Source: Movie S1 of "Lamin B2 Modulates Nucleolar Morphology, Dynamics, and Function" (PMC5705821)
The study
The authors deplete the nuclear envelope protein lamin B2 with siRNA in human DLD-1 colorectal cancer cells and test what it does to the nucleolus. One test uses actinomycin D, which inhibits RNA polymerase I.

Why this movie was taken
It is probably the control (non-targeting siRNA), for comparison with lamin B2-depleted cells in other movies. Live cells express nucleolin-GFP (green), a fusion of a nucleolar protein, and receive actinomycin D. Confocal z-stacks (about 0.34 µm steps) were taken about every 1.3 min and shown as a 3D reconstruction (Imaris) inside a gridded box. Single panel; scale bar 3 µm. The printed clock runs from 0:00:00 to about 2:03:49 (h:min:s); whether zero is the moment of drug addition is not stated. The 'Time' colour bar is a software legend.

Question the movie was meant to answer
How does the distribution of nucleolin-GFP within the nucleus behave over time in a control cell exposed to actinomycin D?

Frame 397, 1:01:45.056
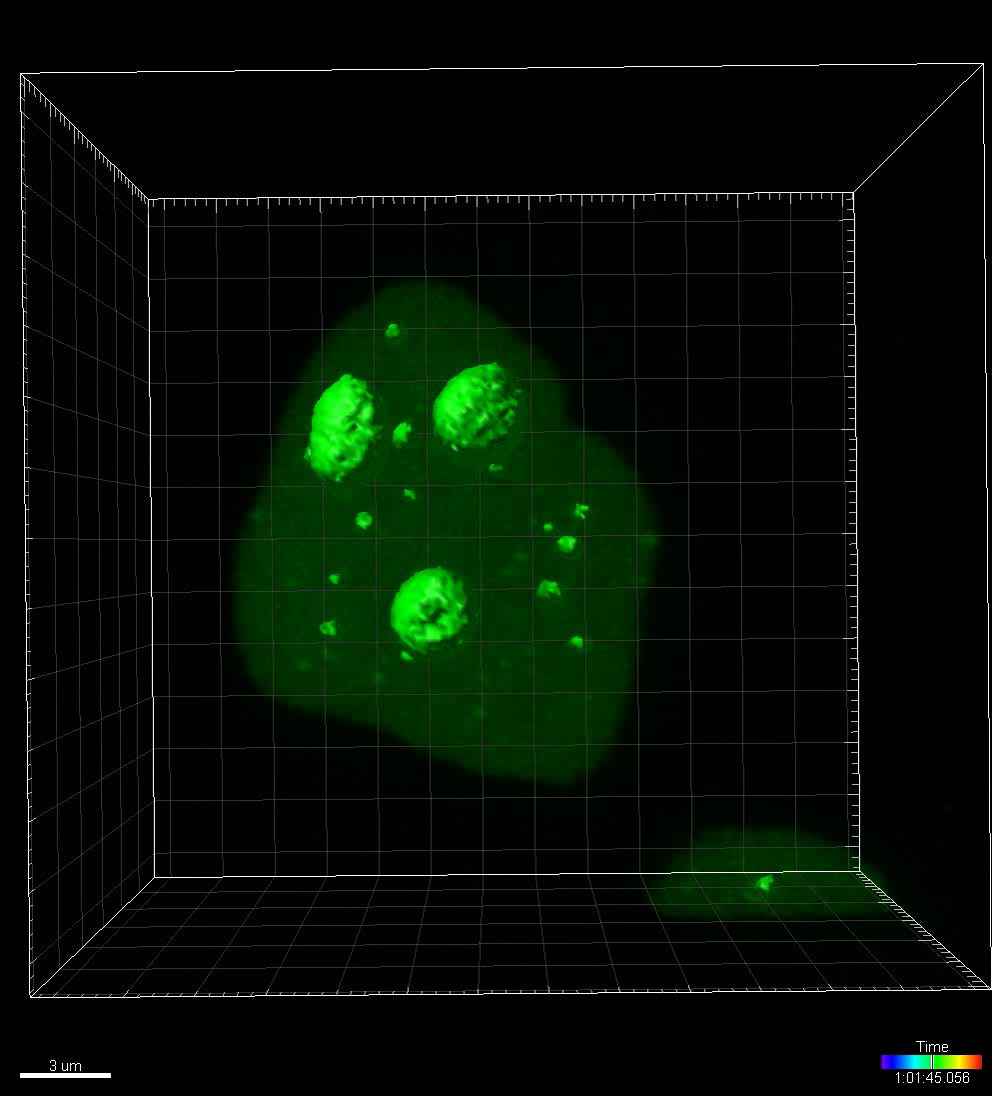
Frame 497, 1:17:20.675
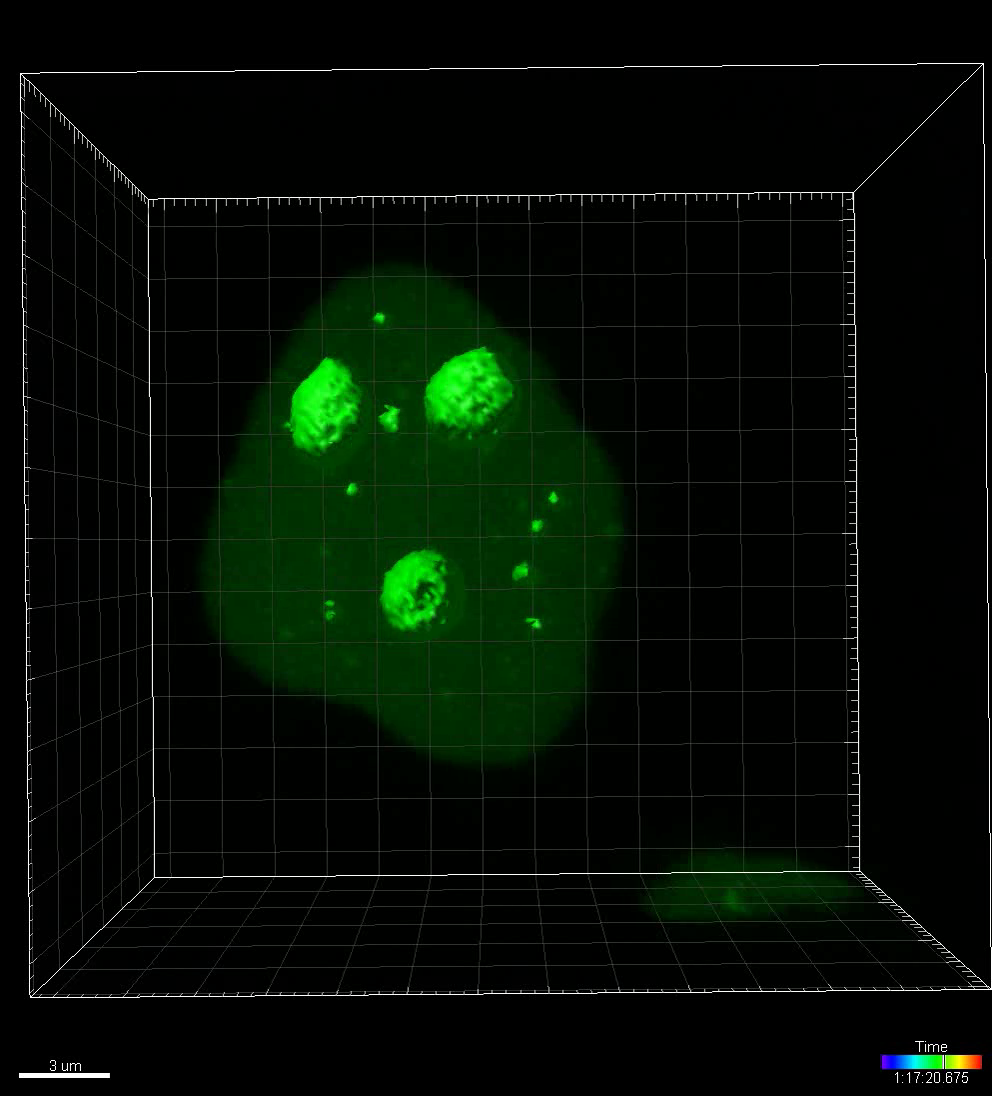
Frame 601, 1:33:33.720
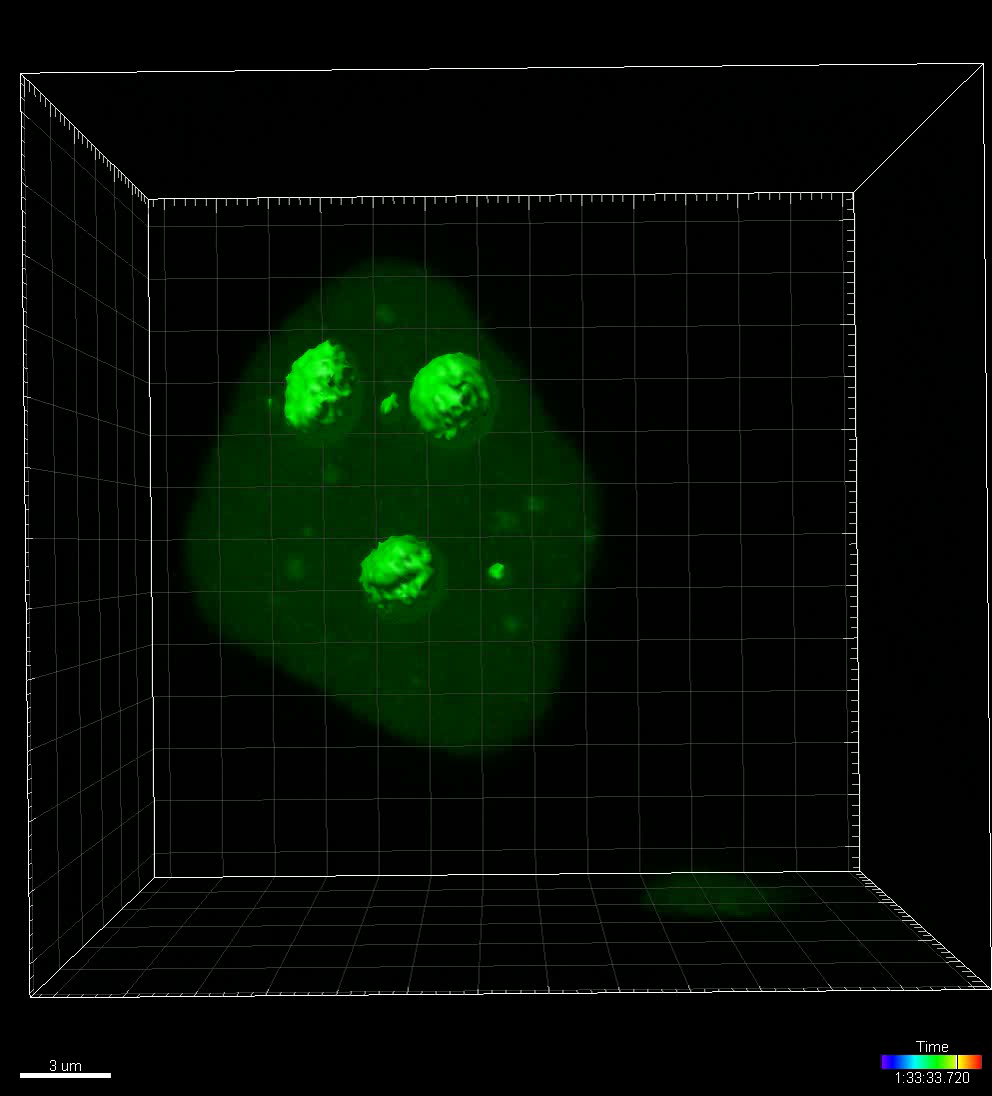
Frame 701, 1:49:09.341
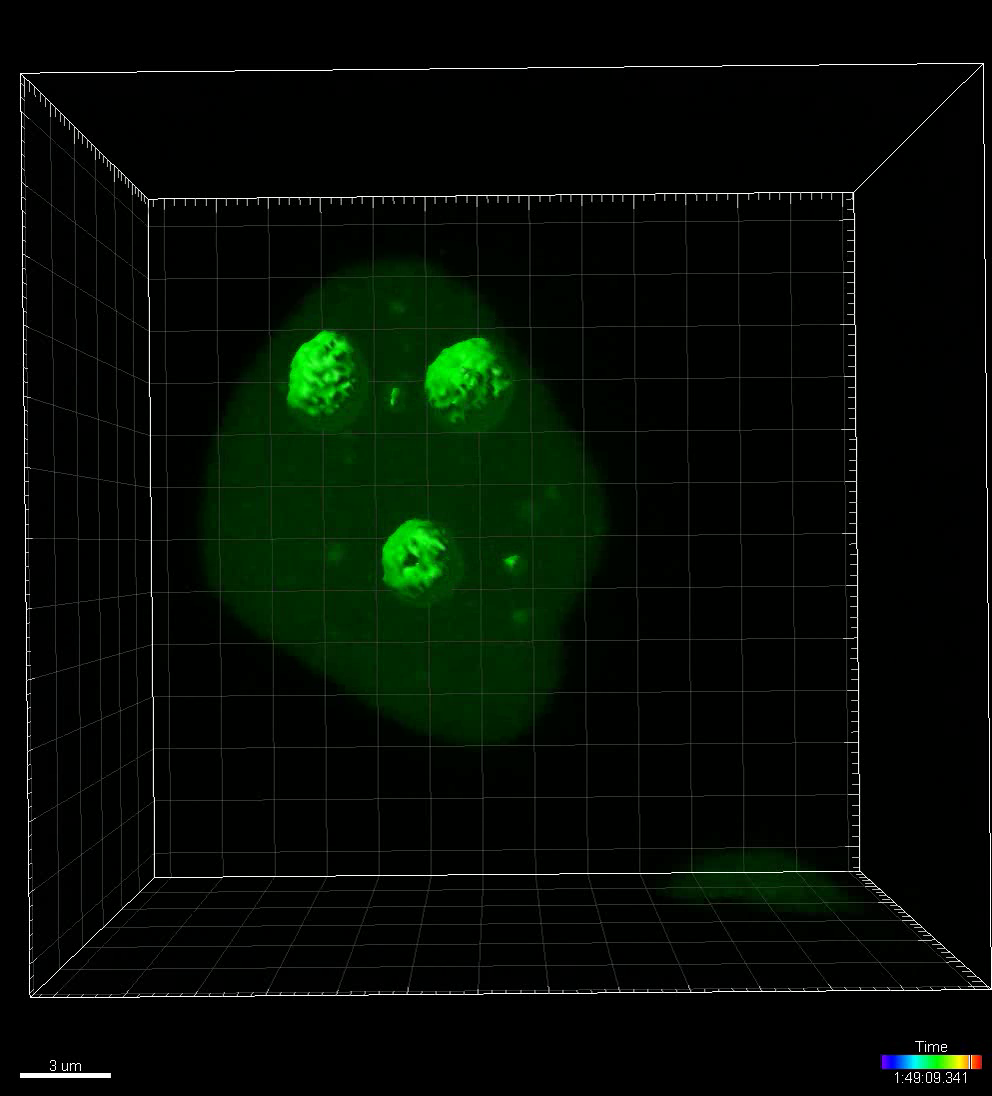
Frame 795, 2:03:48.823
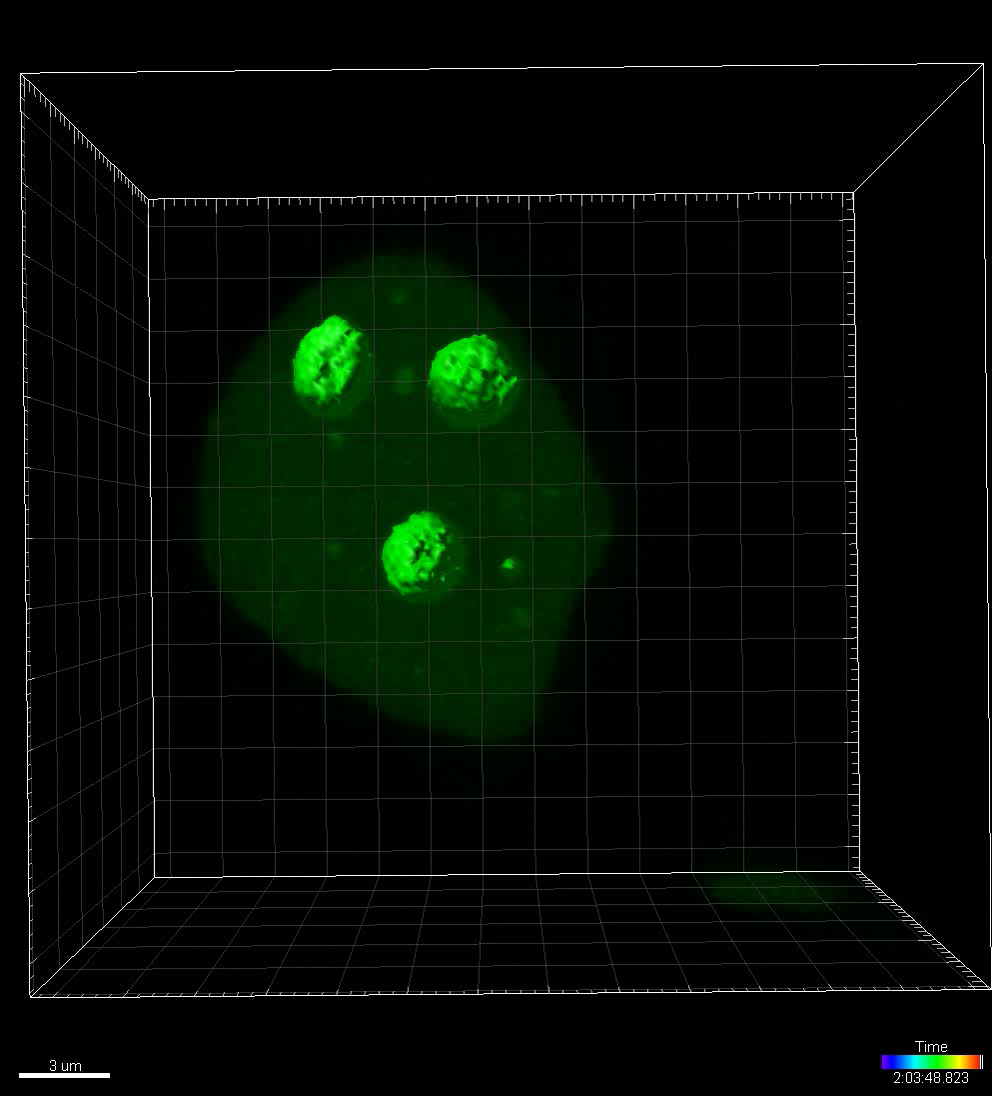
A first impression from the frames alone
A few extranucleolar sites keep nucleolin contrast after dropping out as bright grains. Seen: where late grains vanish, dim round patches remain in matching arrangement, at about 1.2-1.3 times the nucleoplasm by earlier notes, until the end. Most early foci leave no clear patch. Inference: there may be two classes of site, labile foci and a few long-lived bodies of roughly 1 µm. The persistent ones could be Cajal, PML or speckle-associated bodies or inactive rDNA loci that recruit nucleolin. Early patches may simply have been harder to see against a brighter nucleoplasm.

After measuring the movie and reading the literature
Faint late nucleolin spots: mostly a display cutoff
In one drug-treated cell, six nucleolin spots outside the nucleolus stay faintly visible after they seem to vanish, partly because the 3D display paints only spots above a fixed brightness while the cell dims, and partly because about four of them truly fade more slowly than earlier ones; whether they are a different kind of site cannot be told.

Limits first. This is one control cell, without raw stacks, bleach control or second marker. Neither companion movie reaches the relevant stage (0 of 2). What the sites are, and why the cell dims, is untested.

Actinomycin D stops ribosomal RNA synthesis and nucleolin leaves the nucleolus, here gathering into aggregates that fade. Figure 6A shows this same cell, with times that put clock zero at about one hour of drug.

The first reader saw late grains leave round dim patches. This is right: six of eight traced late sites become patches and two are still painted at or near the end. Four patches (top, A, B, D) stand securely at 1.36-1.51 times nucleoplasm at 116-124 min; two (E, F) are at 1.26 and 1.17 and fading. They are nearer 0.6 than 1 µm.

Why do late grains leave patches and early ones seldom? Part is display. The rendering paints signal above a cutoff as a solid surface and leaves the rest as a glow. Brightness just after dropout is about 69 grey levels with no detected trend in time in 43 events, while nucleoplasm falls from 61 to 40. An early dropout therefore leaves a spot little brighter than its surroundings, a late one a spot about 50% brighter. Dropout contrast follows this expectation as a trend (rho 0.67), but only 19 of 43 events fall within 0.1 of it and 23 lie above. Nucleoli develop the same unpainted rims.

Part is not display. Of 98 dropout events 43 left a trackable remnant, early ones included, yet remnants fade at different rates: half-life about 17 and 11 min for dropouts before 40 and at 40-80 min (n = 17, 11), against 65 min after 80 min (n = 6; p = 0.0007 before versus after 80). This counts against my first view that the effect was display alone.

It does not establish two classes. Slow sites are necessarily over-represented among late survivors. Among the six late patches, half-lives run from 16 and 24 min (E, F) to about 70-78 min (top, A, D), with B not measurably decaying; end contrasts are graded from 2.5 to 1.1. Six sites cannot separate a graded spread from two groups, and size at 25 min did not clearly predict lifetime.

The paper describes a steady decline and plots a control residue of about five objects at three hours without discussing it in the passages I read. It shows fibrillarin and intergenic RNA in aggregates generally. New here are only the per-site view, the display cutoff and the unequal fading, all in one cell. Inference: object counts at a fixed cutoff without bleach correction would exaggerate control decline; I could not establish how Figure 6B was thresholded.

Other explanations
1. Two biological classes (labile foci plus about four long-lived sites: top, A, B, D; perhaps also the still-painted mid and C), about 0.2. For: 65 against 11-17 min half-life; in one forward-tracked sample none of the final contrasts lay between 1.1 and 1.4. Against: E and F also dropped late yet fade in 16-24 min; the a check tracker merged 26 seeds into 18 sites and the averaged image fills the gap; survivorship alone enriches slow sites. Cajal, PML, speckle or rDNA identity: no test possible.
2. Lifetime set by initial size: painted area at 25 min against drop time, Spearman 0.30, p = 0.13, n = 26 non-independent seeds. Undecided; compatible with the best explanation.
3. Compression, grid lines or projection overlap as the whole cause, about 0.03. The four secure patches move with the nucleus and exceed random positions; rims and grid lines do make false peaks elsewhere.
4. Focal drift as a contributor to dimming, about 0.1: five of six dropouts fall within about 82-90 min and the neighbour nucleus fades, but nucleoplasm shows no step (48 to 45).

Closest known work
Nearest: PMC5705821 (the source, opened in passages): same cell, same decay, averaged object counts with a residue of about five. Left as new: per-site tracing, the display cutoff, and unequal fading rates among sites in this one cell.
PMC6165600 (opened in passages): same cell line, nucleolin-GFP and actinomycin D dose; speckles still seen after 4 h of drug and lacking H2B; no kinetics.
PMC12937983 (opened in passages): nucleoplasmic fibrillarin foci in p53-deficient cells after doxorubicin or 16 h actinomycin D, a subset (doxorubicin) beside SC35 speckles; fixed cells, different protein.
PMC7871415 (abstract only): bleach-correction plugin for precise segmentation and true intensity dynamics.
My searches found no paper tracking individual nucleolin foci to two decay classes; coverage is limited to open titles and abstracts.

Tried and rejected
First filtering run returned no output and was redone. Forward linking fragmented tracks (1,130 pieces, 174 of 12 or more points), so event counts are not counts of independent foci. The two-cluster final contrast in a check is unsafe: merged seeds, and random controls captured by real foci (95th percentile 3.13). Brightness above the cutoff cannot be read because painted surfaces are shaded, so starting intensity was not measurable. In a check nucleolar-rim peaks were removed by eye. My first draft said D and E were repainted; a check gives D and F once each. My first draft also called the two-class idea unsupported and the finding an artefact; the rate test made me withdraw both.

